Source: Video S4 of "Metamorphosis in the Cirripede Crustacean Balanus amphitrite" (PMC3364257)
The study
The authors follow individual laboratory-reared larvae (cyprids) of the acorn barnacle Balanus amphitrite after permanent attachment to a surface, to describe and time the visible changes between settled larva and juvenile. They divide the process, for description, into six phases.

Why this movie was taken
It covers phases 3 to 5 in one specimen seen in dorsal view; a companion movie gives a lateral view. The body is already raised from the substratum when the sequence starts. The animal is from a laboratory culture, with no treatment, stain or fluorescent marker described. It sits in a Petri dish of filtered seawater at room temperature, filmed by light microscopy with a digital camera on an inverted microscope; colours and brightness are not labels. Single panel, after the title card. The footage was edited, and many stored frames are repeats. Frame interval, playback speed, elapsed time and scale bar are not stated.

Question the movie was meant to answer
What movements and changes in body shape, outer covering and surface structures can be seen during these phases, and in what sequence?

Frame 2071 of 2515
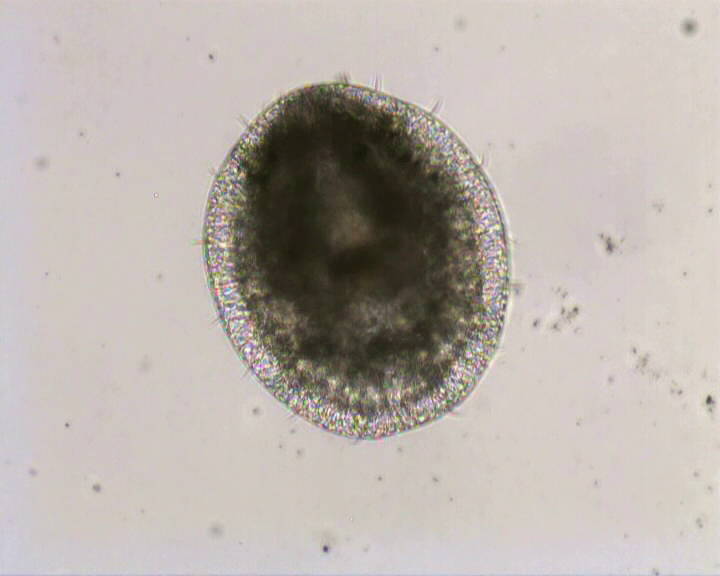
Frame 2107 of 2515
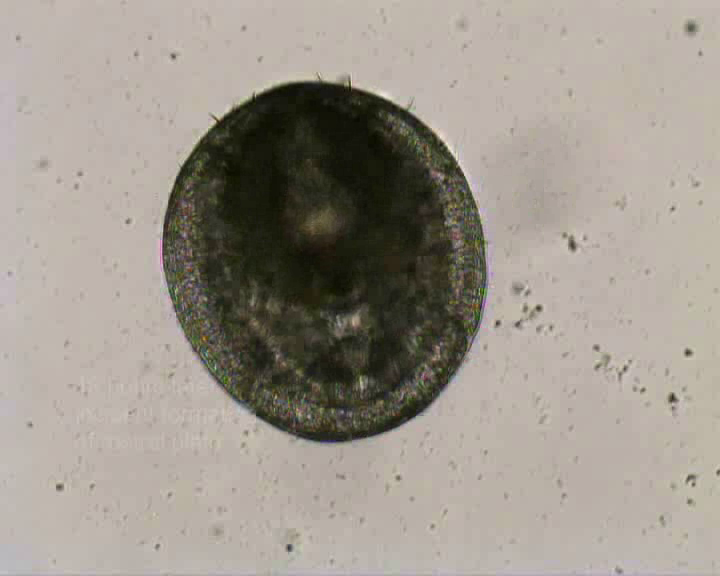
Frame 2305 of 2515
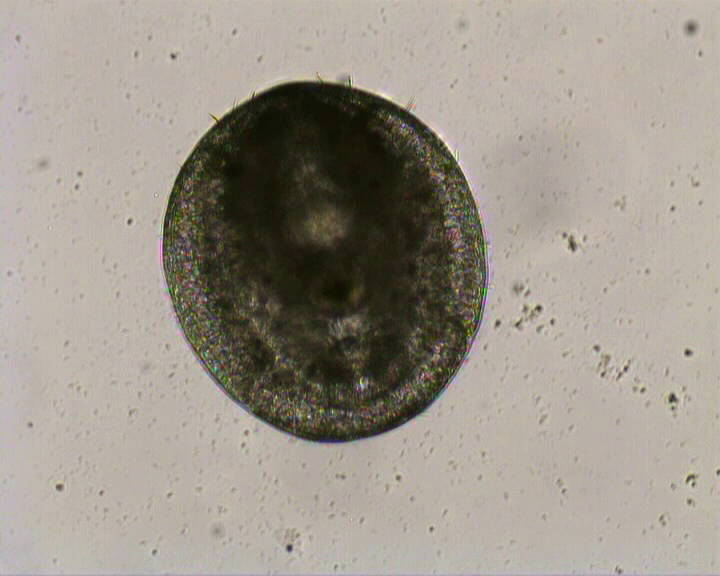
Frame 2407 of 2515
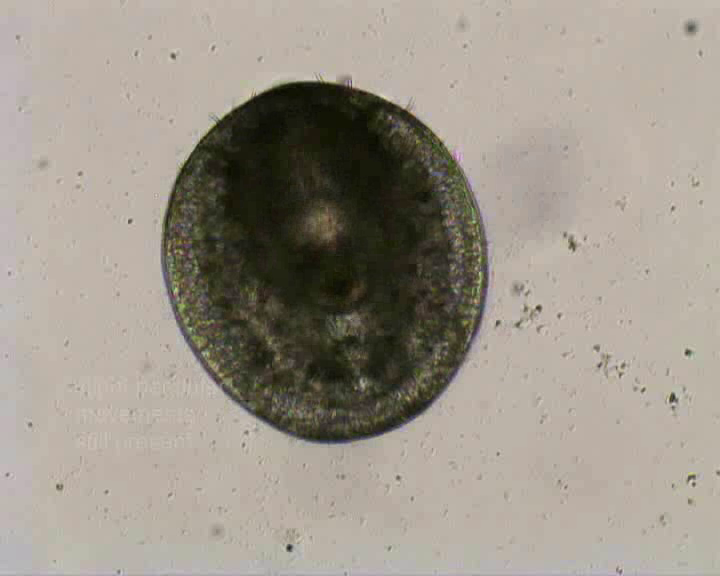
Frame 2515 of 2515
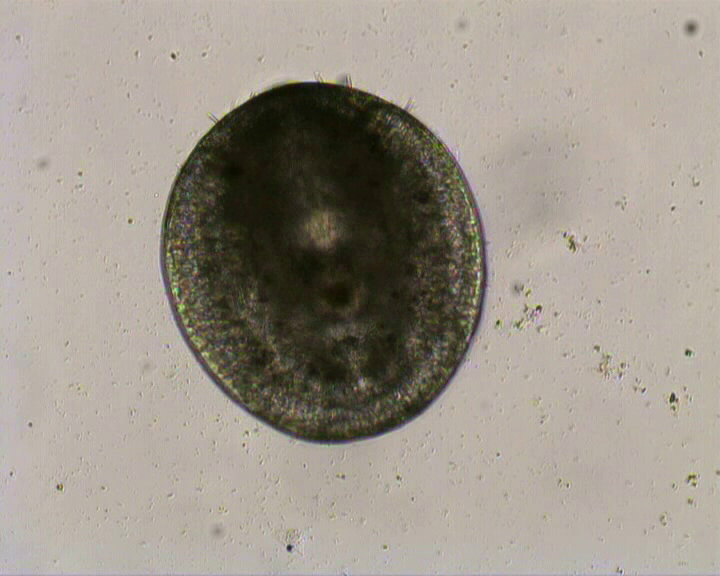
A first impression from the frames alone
Two kinds of internal movement run together: a repeated lengthwise beat and a slower sideways swing, and the swing is now mostly inside the wall. Seen: at 18 hours the margin shifts sideways only slightly, while the window and pigmented body shift the same way several times as far. The lengthwise streaking continues in both the displaced and returned positions. Inference: the pendular movement of phase 3 may not have stopped. Its muscles may now swing the thorax inside the mantle because the base is firmly held, while a separate rhythm drives cirri and thorax. On that view the loss of whole-body swinging reflects stronger adhesion, not a motor pattern switched off. Tilt could exaggerate the sideways shift.

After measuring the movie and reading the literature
Attached baby barnacle leans once, mostly at centre
In one sideways lean filmed some 18 hours after the previous scene, an attached young barnacle's central bright spot moved about five to six times as far as its outer edge, but the same uneven shift occurs when the freshly moulted animal pivots freely, so it does not show that the swing has moved inside the wall.

What decides the cause could not be tested: there is no side view of this animal at 18 hours, no known frame rate and no loosened base. The evidence is one excursion in one animal.

An early juvenile barnacle is a soft bag on a small patch of larval cement. The first reader saw a lengthwise beat and a sideways swing in which the interior outran the rim, and proposed that the phase-3 swing had been confined inside a firmly held wall.

Part of this is seen. With background dust fixed, the rim moves 3-4 px left and the pale window about 20 px, then both return. This happens in 1 of 4 late stretches. The pigmented body does not travel with the window; that half of the observation fails. The beat is real and resumes in the displaced pose, but it is small at the start of the excursion: the pigment stays within 5 px over five samples against 10-22 px in earlier runs. Five-frame sampling could mimic that.

The same animal, pivoting freely soon after the moult, already shows the dark core moving three times as far as the outline, to the same side. Side views of two other movies show why: the apex of an early juvenile sways while its base looks fixed (S3, S5). A leaning bag seen end-on would look much like this. So an interior that outruns the rim is not proof of an internal swing.

Evidence against my reading remains. Wall patches move almost uniformly and the core steps away abruptly; the pigment barely follows; and the ratio at 18 h, about 5, exceeds that of the free pivot. A thorax turning inside the mantle is therefore a live rival.

On adhesion, the authors' captions place 'juvenile more firmly attached' just before 'pivot movements almost ceased, cirral beating ongoing inside', which fits the first reader and overturns an argument in my first draft. Yet in that stretch the window shifted only 4 px sideways over 39 samples while the beat continued. Nor did it swing with a still rim in the two earlier 18 h stretches. Nothing here shows a swing carried on inside a held wall, though the clips are short.

The source paper already reports the main facts: its caption on this shot is 'slight pendular movements still present', and its text carries pendular movement into phase 5 (Table 1). Figs 2-4 do not plot rim against interior. The unmeasured numbers are all that is new.

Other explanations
(1) Thorax turns inside a nearly still mantle, pivoting near the pigment: about 30%. For: window and core shift, wall and pigment barely do; window-pigment line turns from about 8-12 to 37-39 degrees (dark centroid; only about 15 degrees by hand); larger ratio than in the free pivot. Against: one projection, same kind of uneven shift in the free pivot, and 0 sideways interior movements with a still rim in three other late stretches. 
(2) Local body contraction rather than a pendular swing: about 13%; one excursion cannot separate it. 
(3) Drift, focus or splice: under 2%; dust fixed, gradual out and back. 

Adhesion versus fading motor drive: undecided. In favour of the first reader, the film's caption at 1886-1931 says 'juvenile more firmly attached' and is followed by 'pivot movements almost ceased, cirral beating ongoing inside', so the authors also place firmer hold beside loss of pivoting. Against a swing simply carried on inside: in that very stretch the window moved only 4 px sideways in 39 samples while the beat went on. The stretch is short, so a rare swing could be missed.

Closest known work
PMC3364257 (opened): same animal and movie. Same: persistent slight pendular movement, cirral beating inside, firmer attachment with loss of pivoting, probable juvenile-muscle origin. Differs: no measurement of interior against rim, no statement on beat during swing, no claim of an internal swing. Left as new: only these unmeasured numbers from one event. PMC7540746 (opened by keyword): same species after metamorphosis, mineralisation; movement words gave only a reference-list hit. Six searches showed no swing-versus-beat paper. Ref 17 of the paper (Hoeg et al., videos of four cirripedes) and adult cirral-behaviour papers were not read.

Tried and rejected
Dense optical flow gave a near-uniform -4 to -7 px, which would favour rigid movement, but it missed the window's plain -20 px and was discarded as over-smoothed. Brown-hue centroid drifted about 20 px left but follows box-edge background (x=353-356 at rest). Right dark spot lost (jumps +/-23 px); left spot -14 px but with a sudden +14 px y jump, not relied on. Outline orientation changed about 1.7 degrees while fitted band shifts gave almost none; not used. S6 aperture patch dips of -5 to -7 px sideways at 501-521 have low match (0.64-0.75) as the slit closes; not counted, though they could be real internal movement. S5 values at 1849-2057 are a zoomed shot, excluded. My first draft argued that pivoting faded without firmer attachment; the caption read in a check contradicts this and it is withdrawn. Comparing phase-3 and 18 h periods: cannot be run.

